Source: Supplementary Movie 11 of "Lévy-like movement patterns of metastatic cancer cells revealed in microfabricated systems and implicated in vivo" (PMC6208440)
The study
The authors film single metastatic and non-metastatic cancer cells confined to narrow adhesive lines, measure how long each cell moves one way before reversing, and test how inhibiting regulators of actin and myosin affects the movement.

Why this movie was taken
It is one of the inhibitor experiments. The cells are MDA-MB-231 human breast cancer cells, described as highly invasive, treated with the Rac1 inhibitor NSC23766 (100 µM in the matching figure; the dose is not stated for the movie itself). Imaging is grey-scale phase contrast with a 10× objective, with no fluorescent marker. Single panel: the lighter horizontal stripe is a 20 µm wide transparent glass track coated with laminin or laminin 5 (which one is not stated); the dark areas above and below are gold treated to prevent cell adhesion. Frames should be 3 min apart (the method's standard interval); 170 frames, stated length 8.5 h. No clock or scale bar is printed; the track width can serve as scale.

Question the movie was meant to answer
How does a cell on a linear track move, and how does its shape behave, over hours in the presence of the Rac1 inhibitor?

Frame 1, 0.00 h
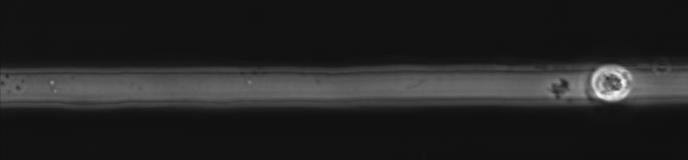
A single MDA-MB-231 breast cancer cell sits on a laminin-coated glass track that lets it adhere and move in only two directions, since the gold on either side resists attachment. To migrate, such a cell normally grips laminin through integrins and pushes a front forward by actin polymerisation. Active Rac1 drives much of this push through WAVE and Arp2/3, which build the branched actin of a lamellipodium, while myosin II, largely under RhoA and ROCK control, contracts the cell body and retracts the rear. A cell keeps its direction as long as one end remains the front, and reverses when the opposite end takes over. NSC23766 blocks Rac1 activation by exchange factors such as Tiam1 and Trio, so the experiment asks whether a cell with less Rac1 activity can still form a front, hold it and keep its shape.

At the start the cell is rounded and tall, roughly as wide as the track, with a bright phase halo and no tail. It is not quite symmetrical: a thin dark rim hugs only the side facing the long free stretch of track. This is probably a very short flat front, so the cell may already be polarised. Its roundness could reflect incomplete spreading, the inhibitor or mitosis; one frame cannot separate these. No other cell is on the track, so contact with neighbours is not steering it here. Lengths in these notes take the whole light stripe as 20 µm; if only its brighter core is bare glass, they would be about a quarter larger.

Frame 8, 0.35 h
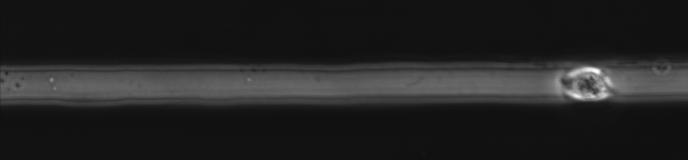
The cell is already travelling, moving first and elongating afterwards. Its body shifts about 12 µm toward the long free stretch of track, beginning while it is still nearly round, with a thin dark rim staying on its leading side as a short front would. After 0.25 h it quickly becomes lens-shaped. Its front flattens around a dark patch, probably debris, that had lain still on the track; the patch shifts about 4 µm toward the body as the front reaches it, perhaps because the front grips it and its actin flow drags it back. The opposite end narrows to a point. The halo fades at both ends but stays bright along the sides, so the ends are thinning while the body remains tall.

This suggests that integrin adhesion and actin-driven spreading are starting to outweigh the cortical tension that kept the cell round, with the track directing the spreading along its axis. Residual Rac1 activity, or Rac1-independent actin assembly, may supply the push; the images cannot tell which. The cell spreads without dividing and was moving from the first minutes, so metaphase is an unlikely explanation of its starting shape, though recent exit from mitosis remains possible.

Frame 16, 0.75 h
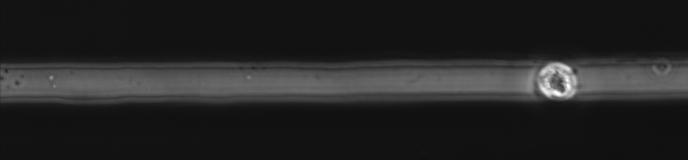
The cell loses its elongated shape but keeps its direction. It stays lens-shaped until about 0.40 h, then the pointed rear pulls in by roughly 13 µm within some 10 min while the front keeps advancing, leaving a round, bright cell by 0.55 h. At 0.65 h the rear sticks again and the cell lengthens slightly with a faint tail, then releases within 3 min. By 0.75 h the cell is round and its rear lies about 6 µm further on, with a small dark bump carried along. A thin dark rim remains visible along the leading side, so a short flat front probably persists under or just ahead of the tall body.

The quick rear retraction suggests that cortical actomyosin tension, probably myosin II under RhoA–ROCK, overcame weak rear adhesions. Lower Rac1 activity could favour this: in A375M2 melanoma cells Rac and Rho signalling restrain each other, and rounded movement goes with Rac1 being held down [PMC2941746].

My earlier view of a cell steadily spreading no longer holds: the spreading was transient. Continued travel behind a thin front makes entry into mitosis an unlikely cause of this second rounding, though it is not excluded.

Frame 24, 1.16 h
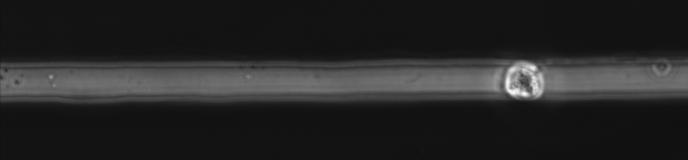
The cell keeps its direction and crawls about one track width (roughly 18 µm) in 25 min, stepping like an inchworm. Its thin, flat front now stands clear of the body, spans the track and advances fairly steadily, reaching about 7 µm ahead of the tall body by 0.91 h, while the rear holds in place. The rear then snaps forward about 6 µm within 3 min, pauses to 1.01 h, and shifts about 10 µm more by 1.11 h, most of it in one 3 min step, bringing the body up behind the front and rounding it again. The track is clean where the dark patch had lain, so the cell has apparently picked that debris up.

Front adhesions are probably holding while myosin II builds tension until rear adhesions release; steady protrusion plus intermittent release would give this rhythm. The front looks lamellipodium-like, so the inhibitor has not abolished protrusion. Residual Rac1 activity through exchange factors the drug spares, or Rac1-independent actin assembly, could drive it. Sustained crawling with a front makes mitosis an unlikely cause of the rounding.

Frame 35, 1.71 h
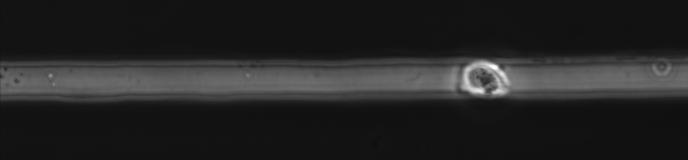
The cell holds its polarity and moves faster and more smoothly, covering just over one track width (about 23 µm) in 33 min. Its thin front, which spans the track, speeds up from roughly 25 to 45-50 µm/h. It first pulls ahead of the body, reaching about 5 µm by 1.36 h. The body and rear mostly catch up between 1.51 and 1.61 h, when the rear moves about 7 µm, a softer version of the earlier snap.

From 1.41 h the round body becomes an oblique oval whose rear tapers toward one track edge, and it does not round up again. Probably the rear is held by remaining adhesions near that edge while myosin II and the advancing front pull the body along. Closer matching of adhesion release to protrusion would explain the steadier gliding, though adhesions and myosin are not visible here.

So this partly inhibited cell can sustain directed movement with a short front and a tall, compact body. Without an untreated cell, the compact shape cannot be credited to lower Rac1 activity.

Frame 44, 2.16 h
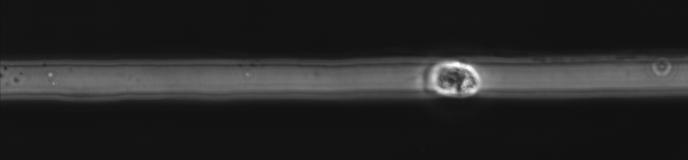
The cell keeps its direction and returns to the stretch-and-snap cycle, so the smoother coupling of front and rear in my last note was only temporary. Its flat front advances about 20 µm in 27 min. Until 1.86 h the rear follows and the cell stays compact; between 1.91 and 2.01 h it lengthens from roughly 30 to 40 µm, flattening as its halo weakens. The rear then shortens abruptly by about 15 µm between 2.11 and 2.16 h, restoring a tall, rounded body.

At 2.01 h the tapered rear reaches about 5 µm behind its 1.91 h position. Passive stretching alone should not push it backward, so this may be a brief opposing protrusion, although a thin tail could have been missed earlier. It withdraws without causing reversal. Probably myosin II tension broke the rear adhesions while front adhesions held. Residual or Rac1-independent front activity thus remains dominant, but the cause cannot be seen here.

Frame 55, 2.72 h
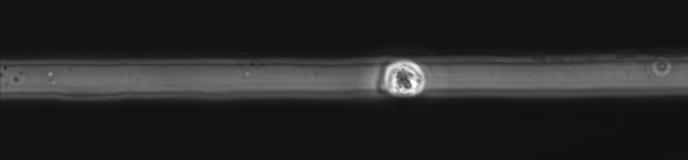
The cell keeps its direction and runs another stretch-and-snap cycle, about half an hour after the last one, with its front advancing about 25 µm in 34 min. Until 2.41 h the rear keeps up and the body rounds and grows taller. Then the rear lags, and by 2.62 h the cell is a flatter teardrop about 37 µm long with its pointed rear almost where it was at 2.51 h. By 2.72 h the rear has moved forward about 15 µm and the cell is round and bright again.

The track-spanning front keeps extending at roughly 45 µm/h while the body rounds, so protrusion appears to continue without needing a spread body. Probably new rear adhesions hold long enough for the cell to stretch, until myosin II tension breaks them. Any backward creep of the rear is only about 2 µm, too little to count as an opposing protrusion like the one I suggested at 2.01 h. Polarity therefore survives repeated rear collapse, although how far Rac1 is inhibited remains unknown.

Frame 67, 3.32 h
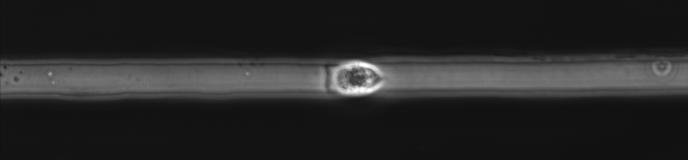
The cell keeps its direction through two soft stretch-and-release cycles and starts another. Its front advances at a nearly constant 45 µm/h or so, about 26 µm in 36 min. By 2.92 h the cell lengthens from roughly 25 to 36 µm and flattens, its tapered rear held about where it was at 2.72 h; the rear then moves up about 10 µm in 3 min and the cell rounds. It sticks again almost at once, drawing the cell into a pointed teardrop by 3.07 h, and releases by 3.12 h. The cell then stays a compact oval while front and rear keep pace, until at 3.32 h the rear stalls and sharpens again.

Since front speed hardly changes as the rear sticks and releases, the shape cycle probably comes mainly from rear adhesion and myosin II tension, with protrusion supplying a steady pull.

The body's rear edge is about 4 µm further back at 2.92 h than at 2.82 h, and about 5 µm further back at 3.07 h than at 2.97 h. A faint tail was already there at 2.82 h, so cytoplasm probably refilled an attached tail. The source of the front's actin push remains unresolved.

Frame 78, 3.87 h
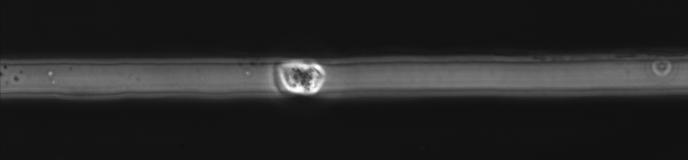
The cell keeps its polarity through two stretch-and-release cycles in 33 min, with the front advancing about 27 µm. First the rear sticks near the track midline, drawing out a thin tail by 3.42 h and stretching the cell to about 44 µm including the tail. The body and tail pull in between 3.47 and 3.57 h. A new hold then forms near one track edge, opposite the leading side of a now slanted front. The cell flattens to about 43 µm by 3.77 h, then its rear jumps forward about 20 µm between 3.77 and 3.87 h, leaving it tall and about 26 µm long.

The shifting hold suggests that rear anchorage is rebuilt at new sites, probably with myosin II tension breaking each in turn. After 3.57 h the body's rear edge moves back about 6 µm, still within the stretch its earlier tail occupied, so refilling of an attached remnant is likelier than a rival protrusion. The front runs near 50 µm/h through the first hold but slows to roughly 35-40 µm/h during the second, so a strongly held rear may drag on protrusion, perhaps by raising tension across the cell.

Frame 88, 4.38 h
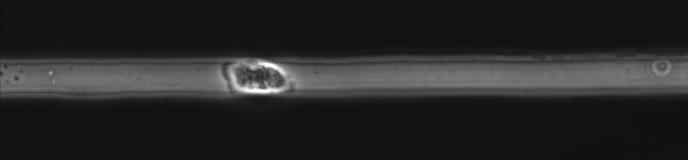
The cell keeps its polarity but interrupts the stretch-and-release rhythm with about 20 min of smooth gliding. From 3.87 to 4.22 h front and rear advance together, about 20 µm, and the cell stays tall and compact at roughly 25-27 µm long. Rear adhesions are probably being released as fast as the front moves, so little stretch accumulates. The rear then almost stops, and by 4.38 h the body is flatter and about 34 µm long, as a new hold takes effect.

A small dark process now lies near one track edge, diagonally opposite the front's leading side. It reaches about 5 µm behind the 4.28 h rear and was absent at 4.28 and 4.33 h, when that ground looked bare. An opposing protrusion starting at the rear therefore seems likelier than an attached remnant, though a very thin strand could have been missed.

The front runs near 60 µm/h during gliding and about 35-40 µm/h once the rear sticks. This fits my last suggestion that a held rear drags on protrusion, although a budding rival front could also take some of the actin supply.

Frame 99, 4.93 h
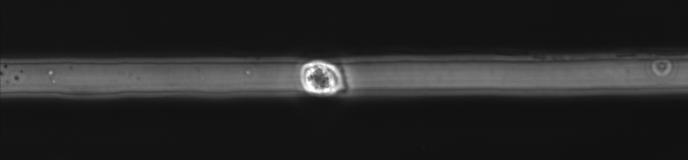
The cell reverses for the first time, after more than four hours of travel one way, by building a second front at its rear. The small rear process near the track edge pushes outward at about 50 µm/h and widens into a flat protrusion spanning most of the track by 4.73 h. The old front still creeps forward about 9 µm, then stalls by about 4.68 h, so the flattened cell, thin at both ends, stretches to about 65 µm. The old front end then collapses, pulling in about 30 µm between 4.73 and 4.83 h and 20 µm more by 4.93 h. The new front keeps advancing throughout, and the cell ends round and tall.

Two actin-driven fronts were probably in a tug-of-war until adhesions at the stalled end failed under myosin II tension. Residual Rac1 or Rac1-independent actin assembly must still suffice to build a front. What shifted the balance is not visible.

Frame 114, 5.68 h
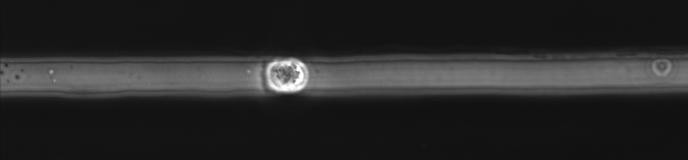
The cell reverses a second time, after well under an hour of travel, and resumes its original direction. Until 5.18 h it stays compact and tall behind its newer front, advancing about 12 µm at roughly 50 µm/h, with one small rear hold released just after 5.08 h. A small dark protrusion then appears at the rear and widens by 5.33 h into a second front spanning most of the track. Both fronts advance for a time, flattening the cell and stretching it to about 55-57 µm by 5.48 h. By 5.53 h the older front has narrowed to a point, and by 5.68 h that end has pulled in about 40 µm, leaving a round cell behind the winning front.

This repeats the first tug-of-war, with collapse at a somewhat shorter length than before. Perhaps stretch raises tension until myosin II breaks the weaker end's adhesions. The older front was still extending when its rival grew, so stalling is not needed to start a reversal. Reduced Rac1 activity could weaken dominance of one front, but the earlier four-hour run and lack of a control leave this open.

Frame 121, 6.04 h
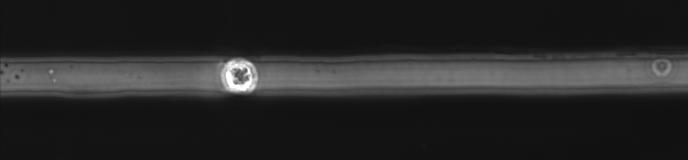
The cell keeps its regained direction and travels about 25 µm in 22 min without a stretch phase, while becoming rounder and taller. Its rear gains on its front throughout, shortening the cell from about 26 to 21 µm. Rear adhesions are probably weak just after the collapse at the losing end, so myosin II tension meets little resistance. This resembles the earlier smooth gliding, but is more compact.

The flat, track-spanning front shortens and becomes uneven by 5.83 h, where the cell meets a small particle, and is no longer distinct by 6.04 h. Meanwhile the front slows from roughly 80 to 40-50 µm/h. Either protrusion is weakening or a short lamellipodium now lies beneath the body and its halo. Small bright lumps at the front could be blebs, but the particle may explain some of them. Continued travel argues against mitotic rounding, though it does not exclude entry into mitosis.

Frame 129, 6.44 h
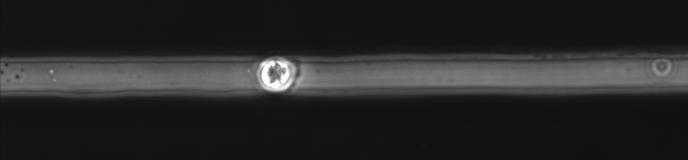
The cell reverses a third time and now heads away from its original direction. It first pauses, still round, until 6.09 h. By 6.19 h the old front is again a flat sheet spanning the track, while a small protrusion has appeared at the rear near one track edge. This rival widens into a second front by 6.24 h and advances at about 70 µm/h, as the old front nearly stalls. The cell flattens and stretches to about 40 µm, then the old front end pulls in by about 26 µm between 6.29 and 6.39 h, leaving a round, tall body behind the new front.

Collapse at 40 µm rather than 55-65 µm weakens my idea of a fixed stretch limit; adhesion strength at the losing end probably matters more, with myosin II pulling it free. Renewed spreading makes entry into mitosis at 6.04 h unlikely. Reversals now come roughly every 45 min, after a first run of over four hours, so one-front dominance has become less stable, whether through the inhibitor or the cell's own variability.

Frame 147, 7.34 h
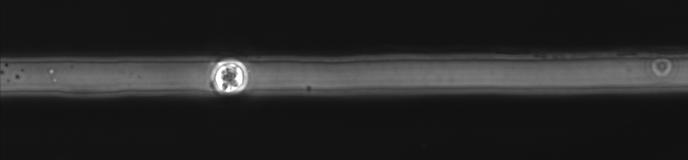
The cell reverses a fourth time, about 40 min after the third, and resumes its original direction by the same two-front contest. It first glides about 14 µm by 6.59 h, round, while its thin front fades until none is distinct. By 6.74 h a flat sheet is visible again ahead of a slowing body. A small rival emerges at the rear by 6.79 h, near the track edge opposite the old front's leading side, and by 6.89 h it has spread across the track as a slanted second front while the old front still extends. The cell flattens to about 44 µm, then the losing end pulls in about 28 µm by 7.04 h. The winner advances throughout at about 70 µm/h, and the cell ends round and tall, about 25 µm from where this interval began.

Myosin II is probably again pulling weaker adhesions free. The fast travel while round suggests a short front under the body rather than failing protrusion. A dark speck stays where the losing end withdrew; it may be a cell remnant or debris. Reversals at 40-45 min intervals suggest that neither end now suppresses its rival for long, but drug effect and natural variability remain inseparable.

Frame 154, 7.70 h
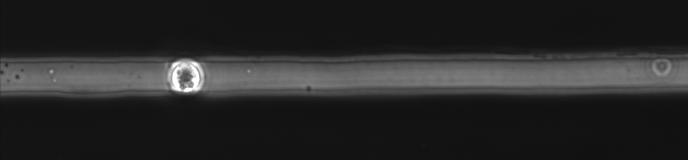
The cell keeps its direction after the fourth reversal and glides about 24 µm in 22 min, at roughly 65-70 µm/h, with no stretch-and-release cycle. It stays round and tall, about 19 µm across, so its front and rear move at the same rate; rear adhesions are probably being released about as fast as they form. A small irregular flap at the leading side near one track edge is lost by 7.44 h, and no flat sheet shows beyond the halo afterwards.

A short front under the body could still supply traction, since a sheet reappeared after the last round glide; bleb-driven movement or passive drift is less likely but cannot be excluded. Sustained travel does not support mitotic rounding. The side flattened along one track edge probably marks where adhesive glass ends.

No rival protrusion has formed by 7.70 h, about 40 min after the last collapse, so the present polarity has lasted about as long as the preceding runs.

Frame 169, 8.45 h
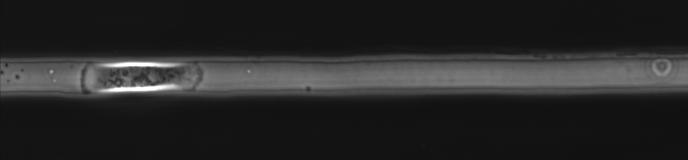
The cell holds its original direction until about 8.05 h, its round, tall body gliding some 22 µm at about 60-65 µm/h, then enters another two-front contest that has no winner yet. A small flap reappears at the leading side near one track edge by 7.85 h and widens into a sheet spanning most of the track by 8.05 h, drawing ahead of the body. This supports my guess that a short front persisted under the round body.

By 8.15 h a rival protrusion has left the rear along the opposite track edge. It fans across the track at about 70 µm/h, then slows to roughly 40-50 µm/h, and the old front slows too, from about 50-60 to about 35-40 µm/h. The cell flattens and stretches to about 64 µm, as long as in the first contest just before its losing end gave way, without either end collapsing. Since other contests ended near 40-45 and 57 µm, no single length decides collapse. Probably adhesions at both ends are resisting myosin II tension, which may also be what slows both fronts.

The rival appeared over an hour after the last collapse, so reversals are not regularly timed. The cell still builds two broad fronts despite the inhibitor, by residual Rac1 activity or another route.

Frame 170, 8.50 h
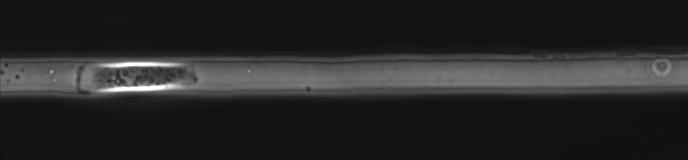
The contest begins to tip toward the older front, so the cell seems to be keeping its original direction. In this last 3 min the rival front loses its flat, track-spanning sheet: its corners withdraw from both track edges, and its tip pulls in about 3 µm and narrows to a small dark nub. The older front stays broad and advances roughly 2-3 µm, near its earlier speed, so the cell stops lengthening at about 63 µm.

Probably actin assembly at the rival end has dropped and its outer adhesions are releasing under myosin II tension, while the older end keeps its grip. In the four completed contests the newer front always won, so this one may show that a newly built front need not win. The rival end has not collapsed, however, and the movie ends before the outcome.

Overall, under the inhibitor this cell still builds broad fronts and migrates, through residual Rac1 activity or another route. Without an untreated cell in this movie, its rounding and later reversals cannot be assigned to Rac1 inhibition.

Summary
On the laminin track, a migrating cell pushes out a front by actin assembly while contraction, probably by myosin II, frees and retracts its rear; direction lasts as long as one end dominates. This MDA-MB-231 cell started round but was already moving, with a thin rim on its leading side; it elongated briefly (0.35 h), and from about 0.75 h a flat front spanning the track stood clear of the body. The front advanced fairly steadily, mostly at 35-60 µm/h, while the rear repeatedly stuck, stretched the cell and snapped forward, interrupted by smoother gliding. This one-way run lasted over four hours and covered about 190 µm by 4.38 h.

A second front then grew at the rear, the old end collapsed, and the cell reversed (4.4-4.9 h). Similar contests reversed it around 5.5, 6.3 and 7.0 h, separated by round, tall gliding. A fifth stretched it to about 64 µm by 8.45 h; by 8.50 h the newer front was weakening, with the outcome unseen. The cell did not divide. (Lengths take the whole light stripe as 20 µm; if only its brighter core is glass, they are about a quarter larger.)

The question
The movie answers the descriptive question clearly for this one cell. Under the Rac1 inhibitor it migrates persistently, then reverses repeatedly, and its shape alternates between round and tall, teardrop-like, and long with two fronts. The 1.71 h frame shows the compact migrating form, 4.38 h the stretched cell with the rear protrusion that began the first reversal, 6.44 h the round state after a reversal, and 8.50 h the long two-ended state. One long run among short ones fits the study's own label for this movie, Lévy walks, though one cell cannot establish it.

What Rac1 contributes is not answered here. The main cell in the study's untreated movie (Supplementary Movie 1) also crawls with a steady front and a rear that catches up in steps, so that rhythm does not need the drug. It stays spindle-shaped, about twice as long for the same track width, and keeps one direction for nearly 13 h. The compact shape and reversals could therefore be drug effects, but one cell on each side, without a measure of Rac1 activity, cannot show it.

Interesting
First, all four completed reversals began with a new front at the rear, sometimes while the old front still advanced. Loss of the old front may therefore follow from competition, for actin regulators or through membrane tension. The untreated cell also grew a rear front, near 12 h, that withdrew without reversing it, so a rival need not win. I am confident of the sequence but not the cause; imaging a Rac or Arp2/3 reporter, or activating Rac optically at the rear, would test it.

Second, losing ends collapsed at lengths from about 40 to 64 µm, while the last contest reached about 64 µm without collapse. Local adhesion strength may matter more than a fixed stretch limit (moderately sure). Paxillin imaging, traction measurements and myosin II inhibition could test this.

Third, the cell glided while round at about 60-70 µm/h, often with no visible front. A short lamellipodium hidden under the body seems likeliest, since sheets reappeared afterwards; bleb-driven movement is possible. High-magnification TIRF of actin and adhesions, with Arp2/3 inhibition, would separate them.

